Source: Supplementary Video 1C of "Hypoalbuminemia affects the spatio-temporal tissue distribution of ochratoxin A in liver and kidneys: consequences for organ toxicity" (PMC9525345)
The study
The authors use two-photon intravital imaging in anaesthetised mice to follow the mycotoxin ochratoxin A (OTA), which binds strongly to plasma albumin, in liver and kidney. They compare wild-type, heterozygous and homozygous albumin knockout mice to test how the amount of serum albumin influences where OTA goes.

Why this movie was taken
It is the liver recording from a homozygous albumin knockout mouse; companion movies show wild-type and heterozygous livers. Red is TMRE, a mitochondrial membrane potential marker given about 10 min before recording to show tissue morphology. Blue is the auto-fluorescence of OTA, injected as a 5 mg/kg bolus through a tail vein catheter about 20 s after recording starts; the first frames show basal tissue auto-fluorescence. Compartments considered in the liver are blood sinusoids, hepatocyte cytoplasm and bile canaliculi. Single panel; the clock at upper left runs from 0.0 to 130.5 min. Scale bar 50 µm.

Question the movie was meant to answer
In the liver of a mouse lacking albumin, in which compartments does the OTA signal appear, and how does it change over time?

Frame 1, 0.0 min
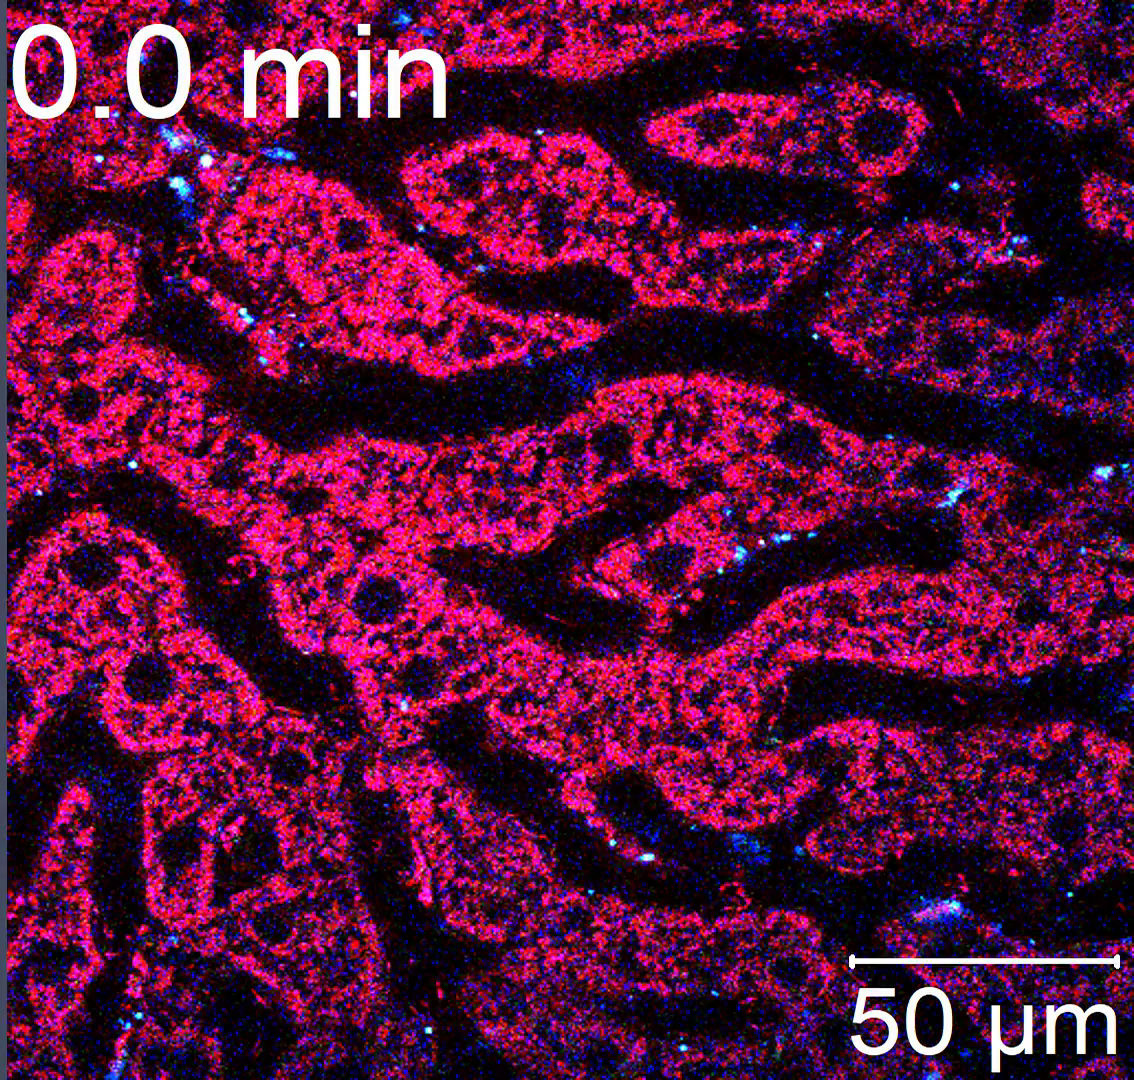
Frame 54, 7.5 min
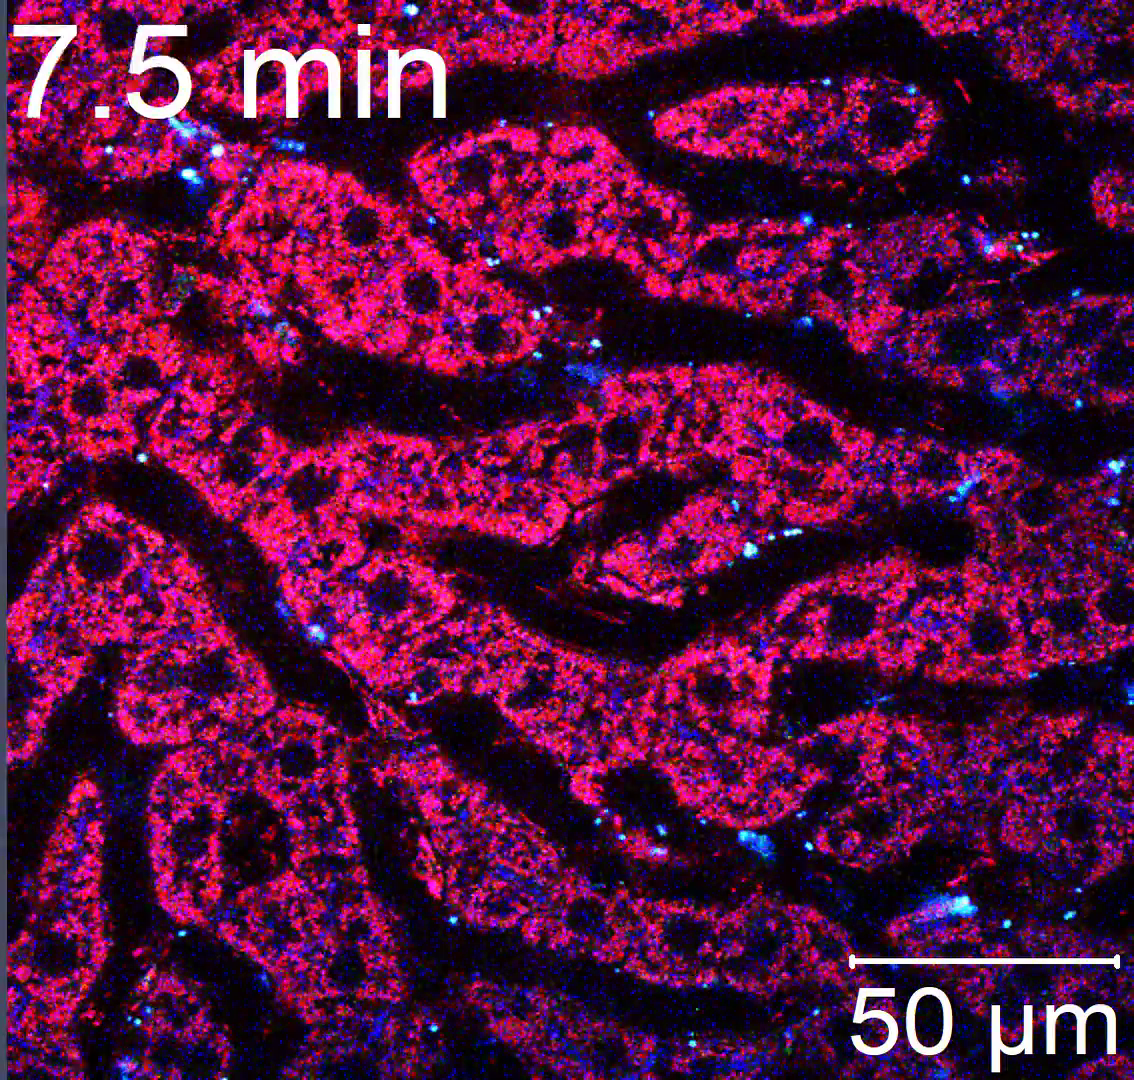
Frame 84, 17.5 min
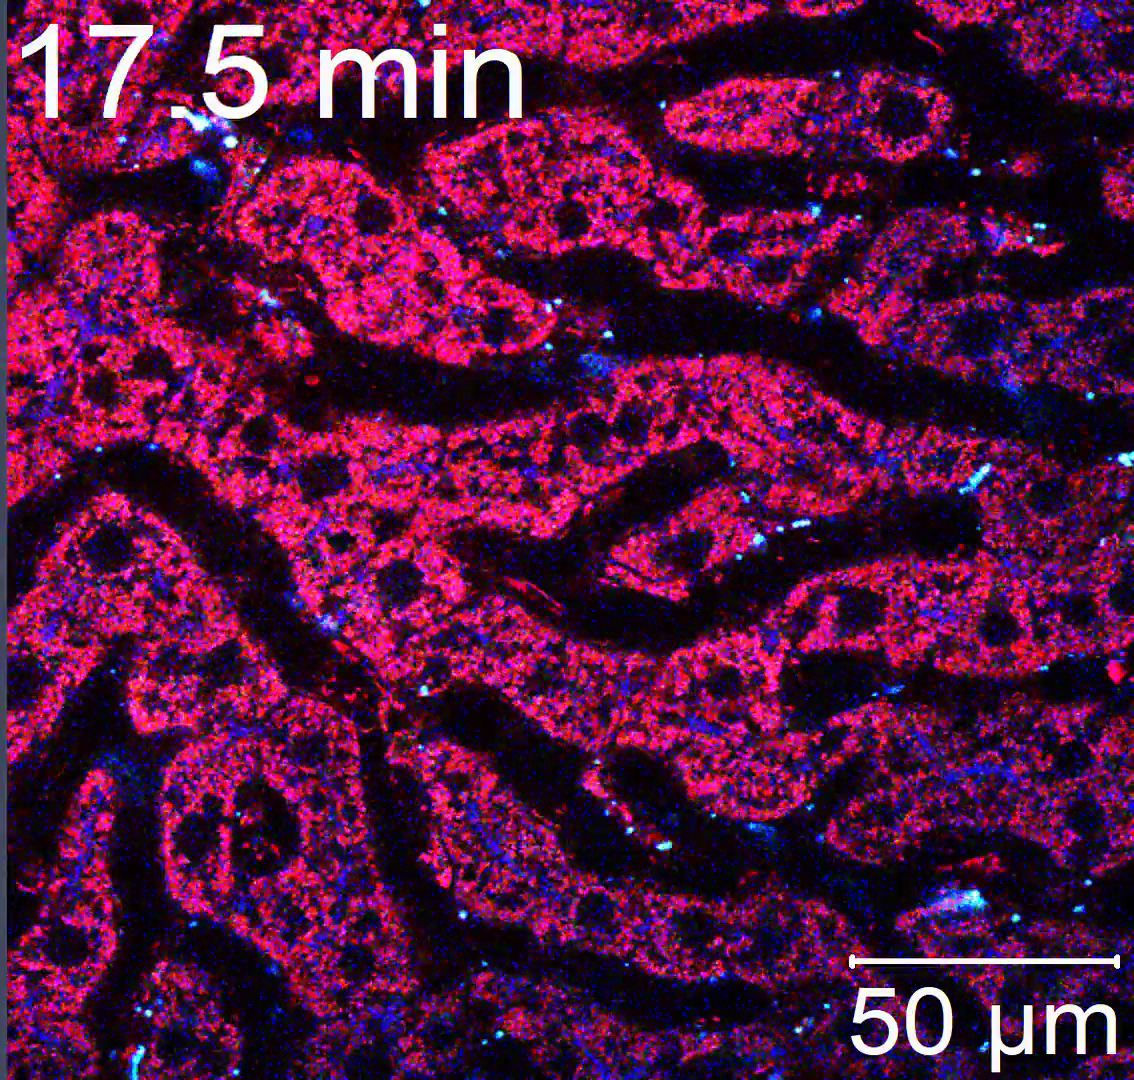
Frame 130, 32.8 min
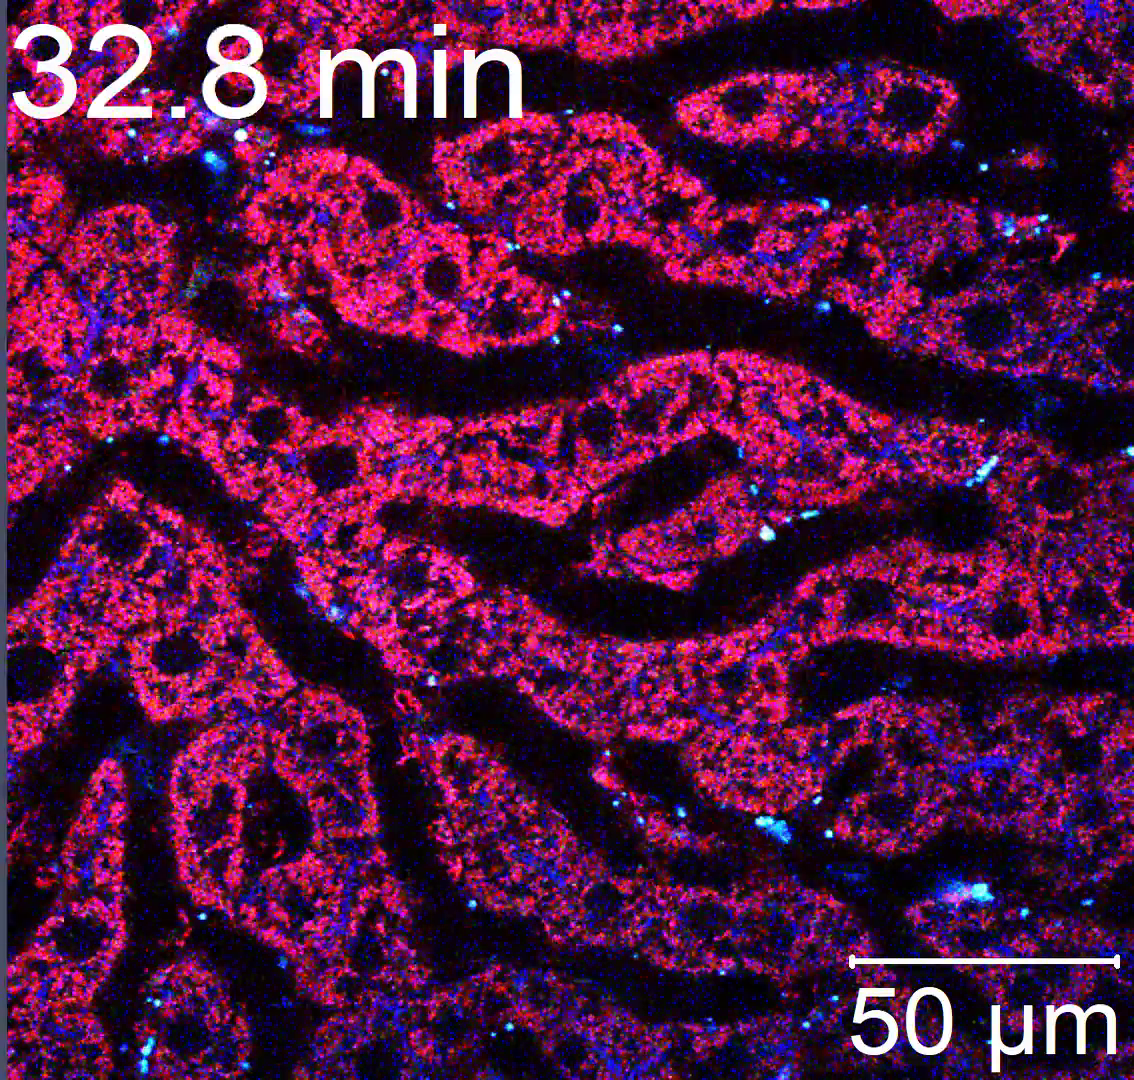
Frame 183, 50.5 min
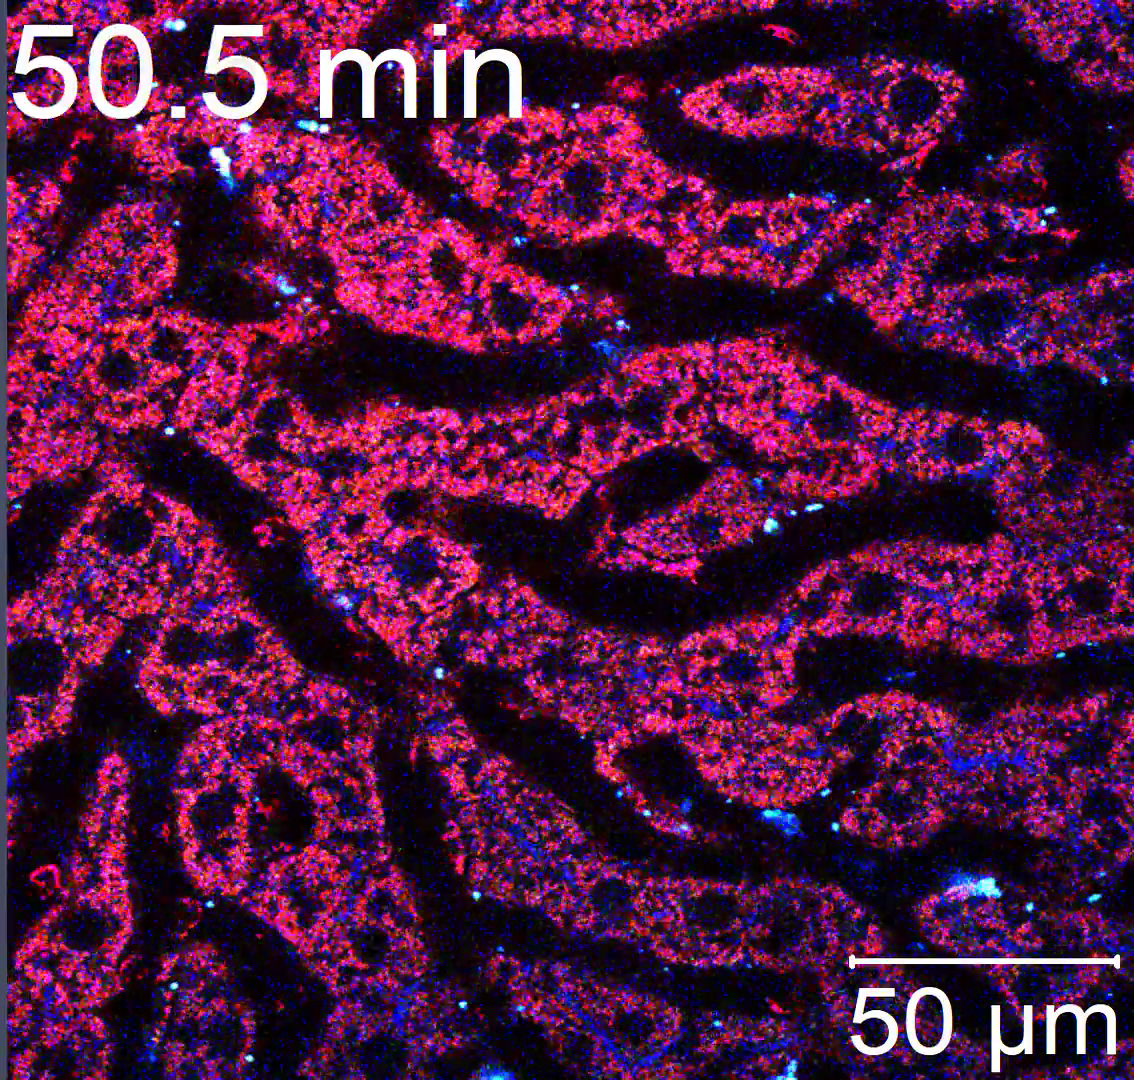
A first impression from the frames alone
Canaliculi keep filling for about half an hour after the blood looks empty, with no matching fall in cytoplasmic signal. Seen: toxin signal fills the sinusoids weakly and clears by about 2 min, yet canalicular lines rise until about 30-40 min while the cytoplasm between them neither falls nor visibly feeds them. Simple transfer from cytoplasm to bile should lower the donor pool. Established: OTA fluorescence changes with ionisation and rises on albumin binding. Inference: albumin-free blood may still carry dim OTA after it looks dark, and canalicular signal could partly reflect a brighter environment in bile (pH, bile-salt micelles) rather than amount. Alternatives are a bound, quenched or vesicular hepatocyte store, or a rising endogenous signal that hides cytoplasmic loss. The apparent compartment ranking may therefore not equal the toxin distribution.

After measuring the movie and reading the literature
Bile fills on after blood looks nearly empty
In one albumin-free mouse liver, the toxin's glow in the tiny bile channels keeps rising for roughly 12-18 minutes after the blood has faded and then holds until about 40 minutes, while the glow of the liver cells hardly changes, perhaps because the amount seen in bile is too small to leave a visible dent in the cells.

What cannot be tested comes first: no movie gives the brightness of the toxin per molecule in blood, cell or bile, so the cause of the mismatch stays open, and there is only one albumin-null liver recording.

In that liver the toxin passes through the sinusoids in about a minute, enters the hepatocytes and then appears in the bile canaliculi. The lag is real. Sinusoids went from 16.8 to 29.8 grey levels and back to 18.2 by 4 min. Canaliculi, measured against their surroundings, rose between 3-6 and 16-24 min in 17 of 18 segments, and in 14 of 15 segments chosen independently on early images. After that fixed regions show a plateau: 12 of 18, then 7 of 18, were still rising. 'About half an hour' is therefore too long for these regions, although an unregistered ridge measure and the paper's plot peak at roughly 30-45 min.

Hepatocyte cytoplasm stepped up at once in 47 of 48 blocks (+4.2) and did not fall on average to 40 min (+1.0 +/- 0.5; 29 of 48 up, 19 down). Rings beside canaliculi changed by -0.6 +/- 0.7 or +0.8 +/- 0.6, so a loss of one or two levels could be missed. That matters, because the whole canalicular excess spread over the cytoplasm is only 0.7 levels. The cytoplasmic channel is also impure: it read 66 before any toxin and tracks TMRE, and in the heterozygote it fell below its own starting value.

Evidence against this modest reading: if canaliculi empty as fast as they fill, the plateau would export 3-5 levels, nearly the whole cytoplasmic gain, and no such fall is seen. Refilling from blood might cover it, since 15 of 16 sinusoid segments stay slightly raised, but spill from tissue may explain that, and in the null kidney 11 of 17 dark spaces were at or below baseline by 3.7 min. Models that include the cytoplasm fit poorly.

The pattern is absent in wild type, and in the heterozygote canaliculi and cytoplasm fall together.

The source already plots these curves (Fig. 2B), reports strong secretion with almost no hepatocyte increase and offers lost albumin retention. It does not discuss the lag, the missing donor fall or brightness. The group's 2021 paper showed bright bile over dim cells and warned that intensity need not follow concentration. What remains is a caution about reading the plot, not a new result.

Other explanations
1. Another blue signal hides a cytoplasmic loss (about 45%, can act together with the main one). For: cytoplasm reads 66 before toxin and tracks TMRE at 0.34-0.37 per level; green rises in wild type too (13 to 39); heterozygote cytoplasm falls below its own pre-injection value (89.6 to 79.4), which toxin loss alone cannot do. Against: wild-type cytoplasm shows no upward blue drift (71.7 to 70.4).
2. Blood still carries dim OTA that refills the cells (about 25%). For: 15 of 16 sinusoid segments stay above baseline at 16-40 min; when the cytoplasm is fitted as well, adding residue lowers misfit from 72 to 53. The paper's kidney plot shows null blood to about 12 min. Null blood peaks at +13 against about +50 wild type and +66 heterozygote, fitting brightening on albumin in vitro or fast extraction. Against: in the null kidney movie 11 of 17 dark spaces were at or below baseline by 3.7 min and 3 more within 4 levels; the other 3 rise slowly like tubule lumens (spaces mix capillaries and lumens, and the baseline drifts down, so a small residue is not excluded). Liver residue may be spill.
3. OTA brighter in bile (pH, micelles), so intensity overstates amount (about 30% as a material effect). Untested; search found nothing direct.
4. Bound or vesicular store, or a fluorescent metabolite (about 15%). Untested. Nuclei stay raised (29.3 to 32-36, 19 nuclei), compatible but not specific.
5. Region choice or focus makes the curve (about 5% for the rise to 18 min: independently chosen early segments repeat it; about 40% for part of the late decline).

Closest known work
PMC9525345 (opened; source) plots the same three curves. Left as new: only the explicit statement that no donor loss is visible, and a pixel budget for why; neither is a new biological result.
PMC8166722 (opened passages; same group 2021, OTA 10 mg/kg; no albumin knockout mentioned in the passages read): canaliculi peak at 3 min, periportal cytoplasm at 9.3 min, canalicular half-life 18 min, only very weak hepatocyte signal. Same: bright bile over dim cells. Differs: early peak, blood plateau. It states that intensity need not be linear with concentration and that metabolites may be missed, which anticipates the first reader's caution.
PMC4307239 (opened passages): two Mrp2-exported agents in perfused rat liver, bile-to-hepatocyte gradient near 50; other compounds.
PMC6162703 (opened passages): albumins raise OTA fluorescence in vitro; not tissue.
PMC7527507 (opened passages): highlight reporting that small molecules leave canaliculi by diffusion; not OTA.
PMC9755509 (opened): highlight of the source; no added kinetics.
Kumagai 1985 known only through the source's Discussion, not opened.

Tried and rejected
Bright-cytoplasm mask on single frames shrinks from 39% to 7% of field as TMRE fades; its late cytoplasm fall was discarded. First averaging run returned nothing, repeated at half size. A transient in nuclei (36 to 32.7 by 4 min) vanished when nuclei were segmented early. Mitochondria-rich versus -poor contrast decorrelates with a fixed mask. Model fits do not identify parameters and are poor when cytoplasm is included, so they are used only to show the canalicular rise alone does not exclude a draining pool. Canalicular masks in wild type and heterozygote are few and near vessels or bright spots, so they give direction only. Kidney spaces could not be separated into capillary and lumen. Searches on OTA brightness against pH and on albumin-deficient rats gave nothing direct.

